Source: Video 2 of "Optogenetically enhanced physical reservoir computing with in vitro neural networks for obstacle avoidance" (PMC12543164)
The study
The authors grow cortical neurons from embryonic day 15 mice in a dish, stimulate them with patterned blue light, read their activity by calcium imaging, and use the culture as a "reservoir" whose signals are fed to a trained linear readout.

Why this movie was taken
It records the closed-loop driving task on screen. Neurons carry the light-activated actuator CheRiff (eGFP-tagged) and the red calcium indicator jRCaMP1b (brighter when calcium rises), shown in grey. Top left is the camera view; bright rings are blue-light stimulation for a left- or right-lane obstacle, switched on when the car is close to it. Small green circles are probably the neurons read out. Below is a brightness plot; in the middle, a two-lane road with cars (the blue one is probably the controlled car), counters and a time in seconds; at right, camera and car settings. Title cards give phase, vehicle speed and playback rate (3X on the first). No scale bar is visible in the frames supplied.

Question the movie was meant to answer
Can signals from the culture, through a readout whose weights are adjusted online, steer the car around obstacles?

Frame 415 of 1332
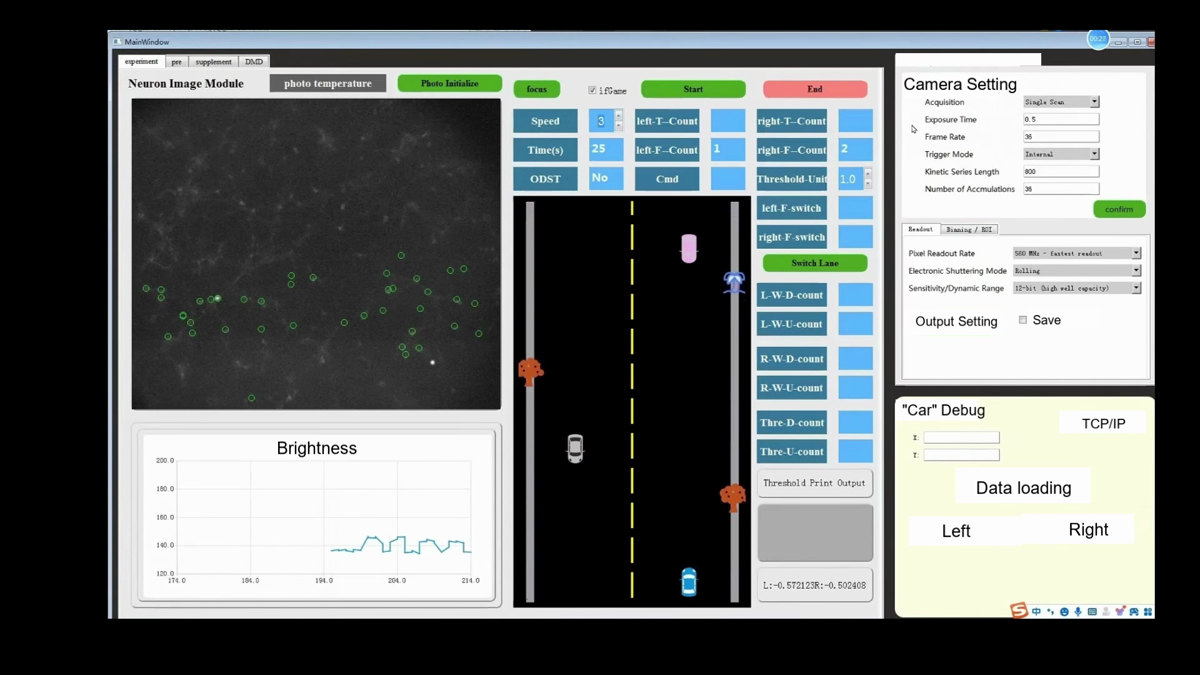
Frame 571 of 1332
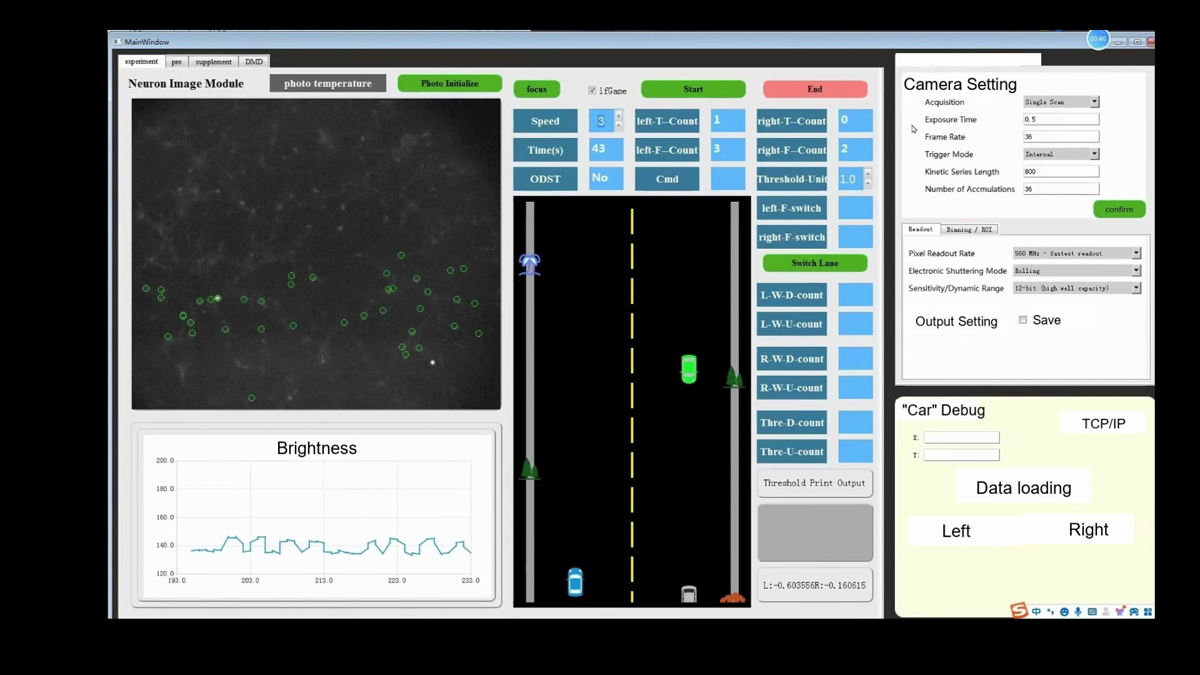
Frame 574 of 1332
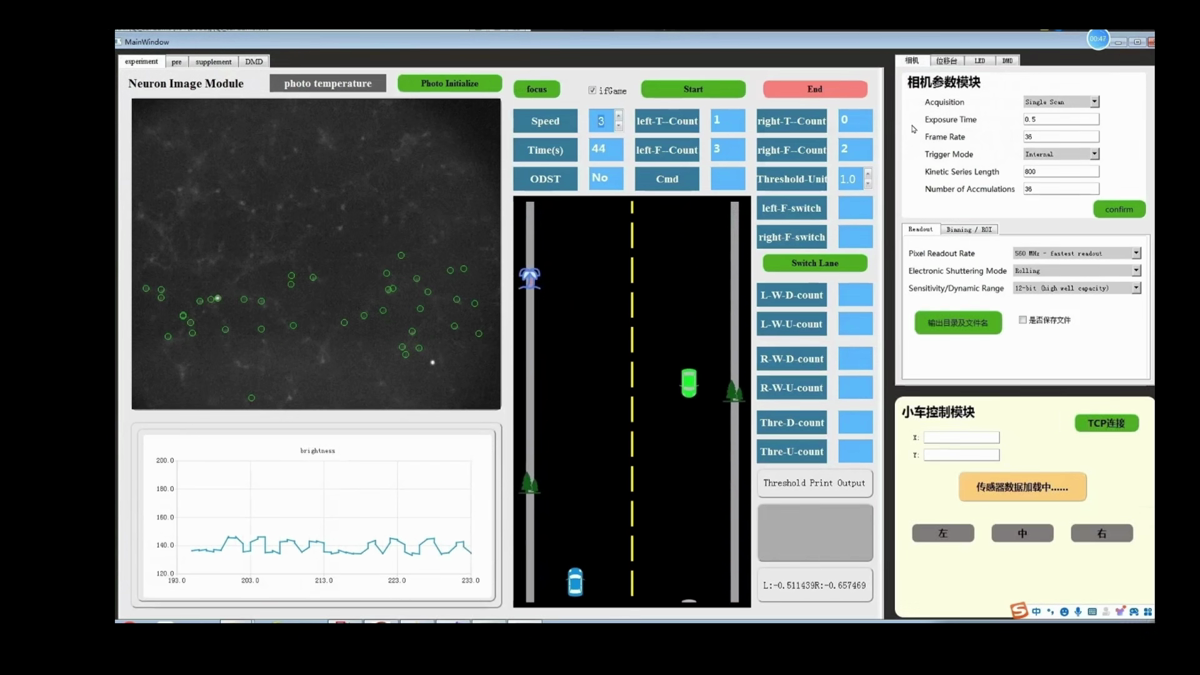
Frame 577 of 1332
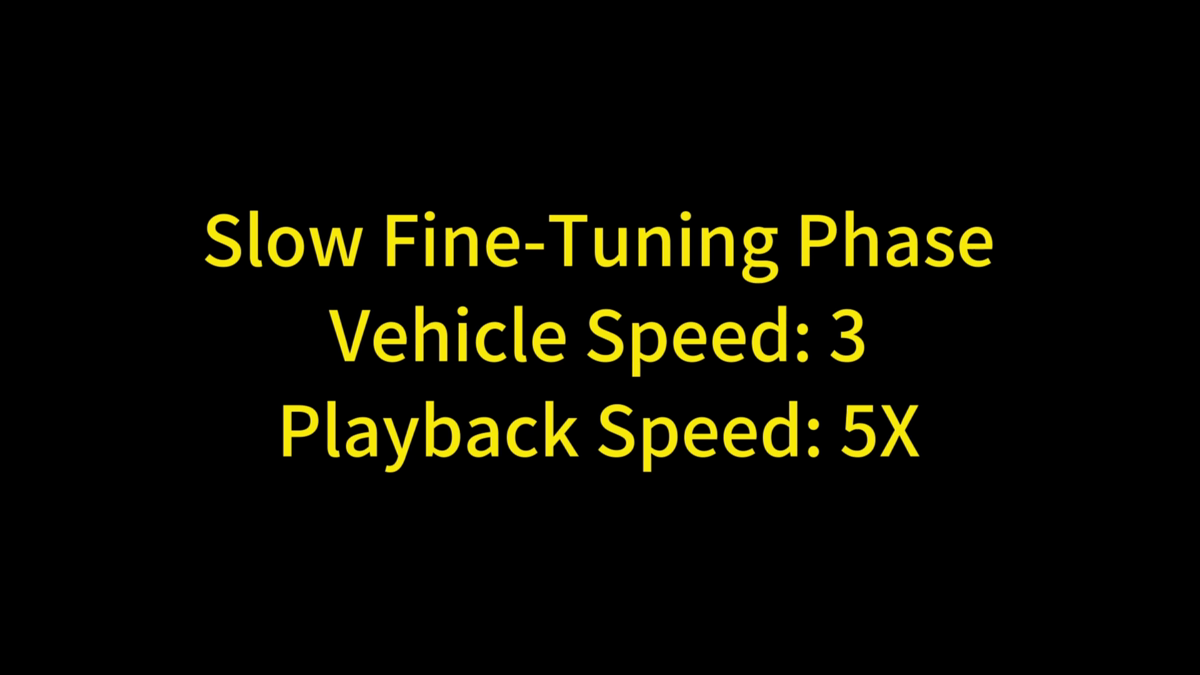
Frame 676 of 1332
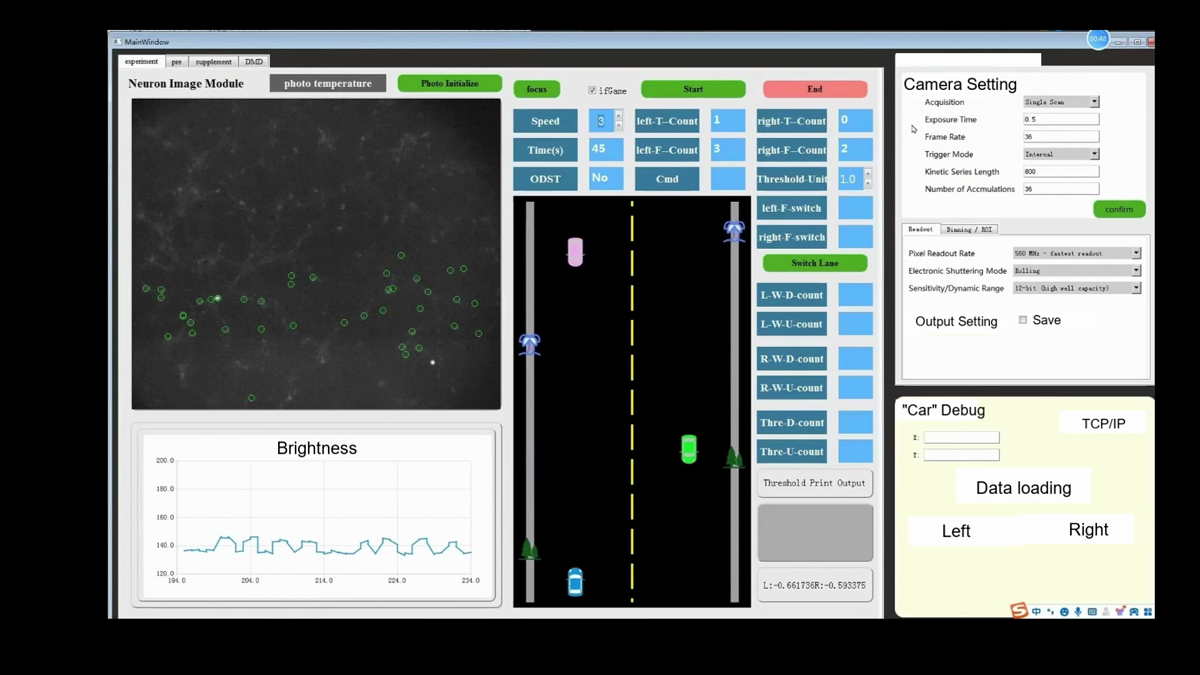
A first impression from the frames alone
Ring haze falls differently on the readout cells for the two patterns and may carry the left/right signal. Seen: circled cells lie outside both rings, and the nearest ones sit in haze that differs between the left and right territories in every pulse, while the cells themselves show no measurable rise in ordinary pulses. Established: CheRiff carries eGFP, and blue excitation produces emission that can leak into a camera channel. Inference: a trained linear readout could separate the patterns from this optical gradient alone, so the dish would act partly as an optical scatterer rather than a recurrent network. Sub-visible synaptic input remains possible because screen compression hides small changes.

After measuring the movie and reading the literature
Stimulation glow alone can tell left from right
In one video of cultured neurons "driving" a car, the glow around each ring of blue light differs so much between left and right that patches of dish with no visible cells sorted all 29 full-brightness light pulses correctly; whether the real device relied on that glow is untested.

The tests that would settle this, rerunning the readout on raw cell-free pixels or on a fixed culture, cannot be run from a screen recording. What follows concerns one culture and 29 usable pulses.

The culture is said to steer a car because neurons near a ring of blue light excite neurons further away, whose calcium is read by a trained linear readout. I asked whether the glow around the ring could do the job.

The glow falls smoothly from about 16 grey levels just outside the ring to under 3 at 100 pixels and under 0.5 at 200. The 39 circled sites lie 75 pixels or more from a ring centre, so left sites brighten mainly with the left ring and right sites with the right. Background around the circles does the same; cell and background differences agree at r=0.98.

Patches without visible cells, matched in distance to the rings, sorted 29 of 29 pulses; so did the circled cells; patches far from the rings sorted 11. With each output limited to its own side, as in the paper, cell-free patches got 12 of 12 paused pulses with no false alarms and displayed cells 9 of 12.

Is there calcium beyond the glow? Circled cells show none on average and decode 10 of 29 once the glow is removed. Forty-three uncircled spots, free of drawn circles, went slightly down (-0.31, -0.38), yet reached +15.6 in a network burst. These limits are real: a signal under about 0.5 grey levels would be missed, and the uncircled spots still decode 21 of 28, perhaps from leftover haze.

Does the device use the glow? Untested, and the evidence is mixed. Its weights have both signs (Fig. 6), as a gradient reader might. But a readout I trained on the displayed cells is thrown far off by the burst, whereas the device's outputs returned to baseline. Fine-tuning was still on and may have cancelled it. Haze also explains the printed outputs less well than ring on/off.

Video 1 shows glow in 8 disc pulses, growing with power. Its single ring flash glows only narrowly and precedes broad brightening of cells.

The paper does not discuss the glow in its text or eight figures and describes no cell-free or fixed-culture control. Stimulus light reaching the sensor is a known hazard, and this protein pair was argued on spectral grounds to avoid it. What is new is only that, in this recording, the glow is sufficient.

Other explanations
1. Weak or sparse synaptic responses in read-out cells, hidden by the screen recording (about 0.4 as the main carrier). For: 21/28 in uncircled spots and the detection limit; the culture can burst, once during a left pulse, and one ring flash in Video 1 is followed by broad brightening. Against: mean cell-specific change is zero or negative. The one burst lit both clusters, left +10.8 and right +7.5, so it carries little side information.
2. Stray blue light exciting CheRiff directly in read-out cells (about 0.07). This should give calcium above background nearest the rings. In 26 uncircled spots within 110 px of a ring centre it was -0.41 (left) and -0.38 (right).
3. Glow created by compression or display scaling (about 0.03). Against: smooth, ring-centred, in 29 pulses and in a separately made movie.
4. eGFP emission, reflected blue light, or blue-excited indicator or medium as the source. Not separable here.

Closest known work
Nearest opened: PMC6066578 (passages). It measures stimulation-LED light reaching the imaging sensor in mice without indicator, so the hazard and its control are known. It differs in being a miniature microscope with red stimulation and no trained readout.
PMC6041400 (passages): same pair, CheRiff-eGFP with jRCaMP1b, in rat cultures with patterned blue light and non-stimulated zones. It argues the spectra avoid optical cross-talk and uses a >570 nm emission filter. It has no trained readout and, in the passages read, no cell-free test.
PMC12543164 (source; opened): attributes steering to network activity.
PMC12640144, PMC6466639 (not opened): all-optical crosstalk.
Left as new: in this one recording, glow on cell-free patches is by itself enough for the left/right readout of a living "reservoir". Seven searches found no such report.

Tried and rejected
Circled cell minus annulus without gain correction decoded 24/29; likely leftover haze, since gain correction gave 10/29.
My first draft used the burst as support for a glow-tuned readout. A simulated readout on the displayed cells is strongly disturbed by the burst while the device was not, so I withdrew it.
Accuracy against number of units rose for cells (0.26 at 2, 0.85 at 15) and cell-free patches (0.67, 0.97); scoring differs from Fig. 8a, so not used.
Predicting off-pulse output variation failed for cells, residuals and cell-free patches (cross-validated r -0.39 to 0.08).
The Brightness plot rises about 3-9 units in pulses and is at 135.8 by frame 955 despite the burst; what it averages is unknown, so not used.
One near-black frame was excluded.

